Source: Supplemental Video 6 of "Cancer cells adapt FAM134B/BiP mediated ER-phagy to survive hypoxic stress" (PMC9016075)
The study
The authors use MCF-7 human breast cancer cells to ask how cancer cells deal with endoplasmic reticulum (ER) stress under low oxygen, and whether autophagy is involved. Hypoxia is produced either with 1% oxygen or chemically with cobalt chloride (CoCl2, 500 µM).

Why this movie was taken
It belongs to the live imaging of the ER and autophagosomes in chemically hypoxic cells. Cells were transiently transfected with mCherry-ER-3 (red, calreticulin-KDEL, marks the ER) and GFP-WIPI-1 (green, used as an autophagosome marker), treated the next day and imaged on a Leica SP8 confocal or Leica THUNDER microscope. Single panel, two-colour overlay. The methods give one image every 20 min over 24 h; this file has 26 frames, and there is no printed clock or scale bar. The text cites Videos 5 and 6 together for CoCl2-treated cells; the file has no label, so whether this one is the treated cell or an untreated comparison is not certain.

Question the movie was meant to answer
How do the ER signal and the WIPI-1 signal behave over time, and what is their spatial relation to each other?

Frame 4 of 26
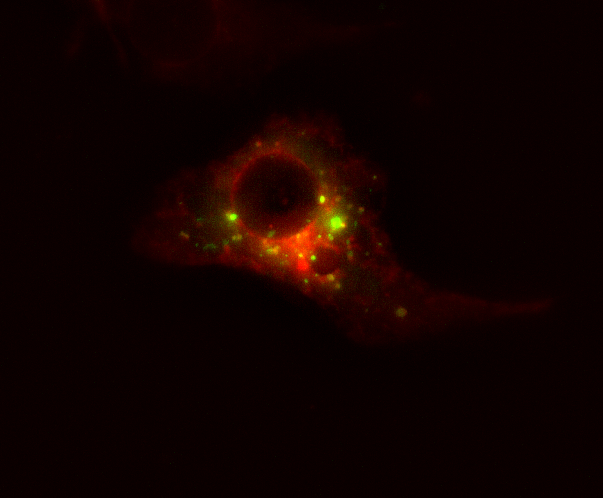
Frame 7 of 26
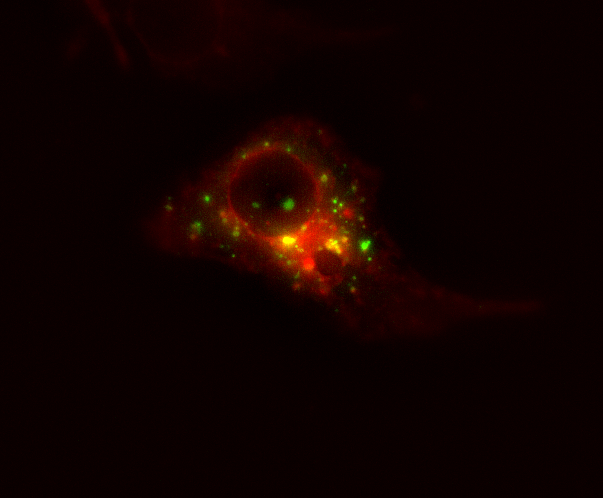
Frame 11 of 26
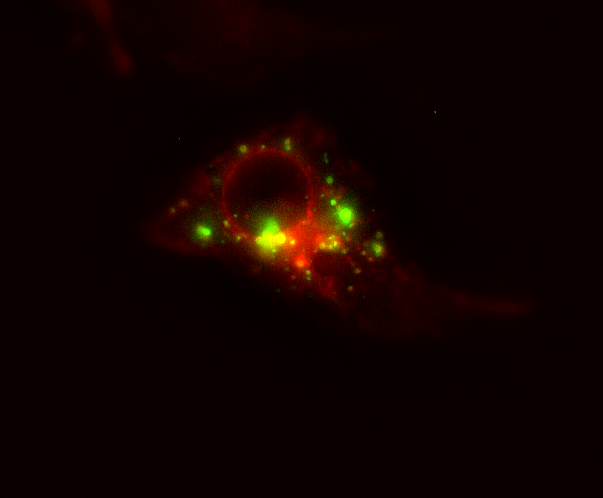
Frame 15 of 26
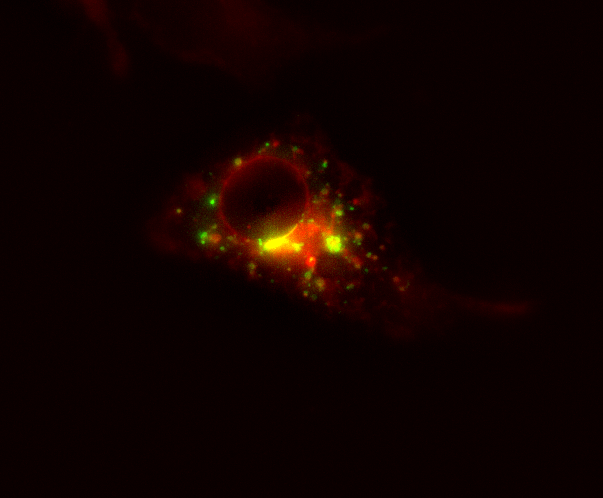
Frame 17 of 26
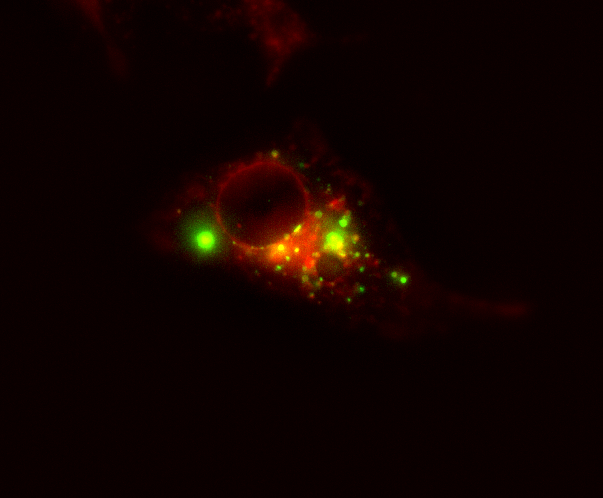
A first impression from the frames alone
An earlier WIPI-1 body apparently crosses the nuclear rim and gains ER-marker overlap as it does so. Seen: a spot within the outline swells into a disc by frame 8, abuts the rim at frame 9, straddles it as an elongated body at frame 10, and lies largely outside as a wedge and then a plate by frames 13-15. At frame 10 the end inside the outline carries WIPI-1 almost alone, while the end on the ER carries both markers. Inference: a body might leave the nucleus or an envelope pocket, by a budding or nucleophagy-like route or through a local rupture. A cytoplasmic body sliding off the top of the nucleus would give the same projection and is simpler. With long gaps between frames, continuity is likely but not certain.

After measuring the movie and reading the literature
WIPI-1 body appears to cross nuclear edge
In one cancer cell, a blob of an autophagy protein swells within the outline of the nucleus, spreads along its edge and ends up mostly over the ER outside it, but a flat single-plane movie cannot tell whether it was ever inside the nucleus.

What cannot be tested comes first. This is one body in one cell, in one plane, without a lamin or DNA label. Nuclear location, continuity between frames and exit are therefore unproven.

What is seen is real. GFP-WIPI-1, usually a cytoplasmic autophagosome marker, appears within the outline of the nucleus drawn by the ER marker. A body lies wholly inside that outline at frames 7-8, carries a bright arc on the rim at frame 9, is 65% inside at frame 10 and 32-46% inside at frames 11-15. The nuclear centre moves only about 2 px between frames 8 and 10, so drift does not explain it. Later bodies in the same cell stayed within the outline, so one of two episodes crossed.

Continuity is weak. Green within the outline rises 2.5-fold from frame 8 to 10 and clips. The body either recruits WIPI-1 or merges with, or is replaced by, another.

The ER-marker gain has a mixed result. At frame 10 red is no higher than in reference frames. At frames 11-15 it exceeds all 11 references in every frame, by about 20% of their mean, which goes against my first reading. Saturation and a green-to-red slope near 0.09 could produce much of this, so uptake of ER is neither shown nor excluded.

Depth is unresolved. Early spots and the frame-8 disc are nearly as sharp as cytoplasmic puncta, which goes against a body far above the nucleus but fits a groove, a pocket or a true nuclear body. The arc coincides with the rim and cannot be put on either side.

Video 5 has a small version in one of two GFP-positive cells. The gap between spot and rim closes from 25 px to below zero in frames 6-12. The rim retreats about 20 px, but the spot also moves about 15 px in frames 8-11. Nuclear movement contributes; it is not the whole account. No large crossing body was seen in the other five movies sampled, two of which show no ER channel.

I judge a cytoplasmic body over the nucleus or in an envelope pocket most likely, about 60%; separate bodies 20%; true exit about 15%.

The source text, Figs. 1, 2 and 5 and the Word supplement do not report it; Supplementary Fig. 2d-f could not be viewed. The nearest paper opened shows late endosomes in ER-marked nuclear invaginations. What remains new is the WIPI-1 identity and the swelling sequence, seen once. A z-series with a lamin label would settle it.

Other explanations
1. True intranuclear body leaving or budding from the envelope (nucleophagy-like), about 15%. For: near-plane sharpness, arc moulded to the rim, straddling, possible red gain in frames 11-15, later bodies staying within the outline. Against: no z or lamin label, no visible lasting gap, green jump at frame 10, 1 event only, 1 of 2 episodes.
2. Separate bodies: the inside disc fades and an ER-side body grows, about 20%. For: green jump, three-part frame 10, rim-side clusters already outside in frames 6-7, fast rise and fall of other bodies. Against: ordered radius 19.5, 25.8, 34.2, 37.5, 42.0 px. The half-maximum segmentation may include neighbours from frame 9 on, so this ordering is not independent proof.
3. Local rupture admitting cytosolic GFP-WIPI-1, about 3%. Against: upper nucleus darkens (sum 4.5k to 0.9k in frames 8-13).
4. Extracellular green debris, about 2%. For: debris is visible in Video 5. Against: growth from in-focus puncta and moulding to the rim.
Bleed-through or saturation is an artefact that inflates the yellow; it does not make the green body.

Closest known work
Nearest: PMC8363911 (opened): Rab7 late endosomes move live in ER-GFP-marked nuclear envelope invaginations. Same: cytoplasmic compartment within the nuclear outline, calreticulin-KDEL-type marker. Differs: Rab7, colon cancer cells, short imaging. Left as new: a large WIPI-1 body that swells within the outline over several frames and appears at and beyond the rim, once, in one MCF-7 cell.
PMC10264389 (opened): outer nuclear membrane taken up by endolysosomes after ER stress; differs: MEF, recovery phase, inner-membrane proteins not delivered.
PMC6371487 (opened): nucleophagy, LC3-lamin A/C, MDA-MB-231 and MCF-7 after DNA damage; no WIPI-1 match in passages returned.
PMC13366062 (opened): nuclear PI3P puncta in HeLa with GFP-2xFYVE; no exit in passages read.
PMC10112964 (opened): nuclear buds with BECN1/LC3B in mouse fibroblasts.
PMC4493456 (opened): WIPI review; no intranuclear WIPI-1 body in passages returned.

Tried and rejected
- Rim-side assignment of the frame-9 arc: fitted circle puts it 3 px inside, but the local red rise coincides with it.
- Rim dent in frames 11-15 (2-3 px) as proof of an outside body: frames 17-20 vary similarly.
- 'Red unchanged' as evidence against ER gain: held in frame 10, failed in frames 11-15; withdrawn as a general statement.
- 'Video 5 spot nearly stationary': wrong for frames 8-11; withdrawn.
- Ellipse fits for the lower Video 5 nucleus were unstable; absolute positions used. Video 5 rim positions differ by up to about 19 px across the sampled columns because the rim slopes, so gaps are approximate.
- Channel offset -0.5 to -1.5 px, weak correlations.
- Late edge widths and the left-blob focus comparison: clipped green, not reliable.
- Upper Video 5 cell: one marginal in-outline spot (frame 16); no rate can be given.

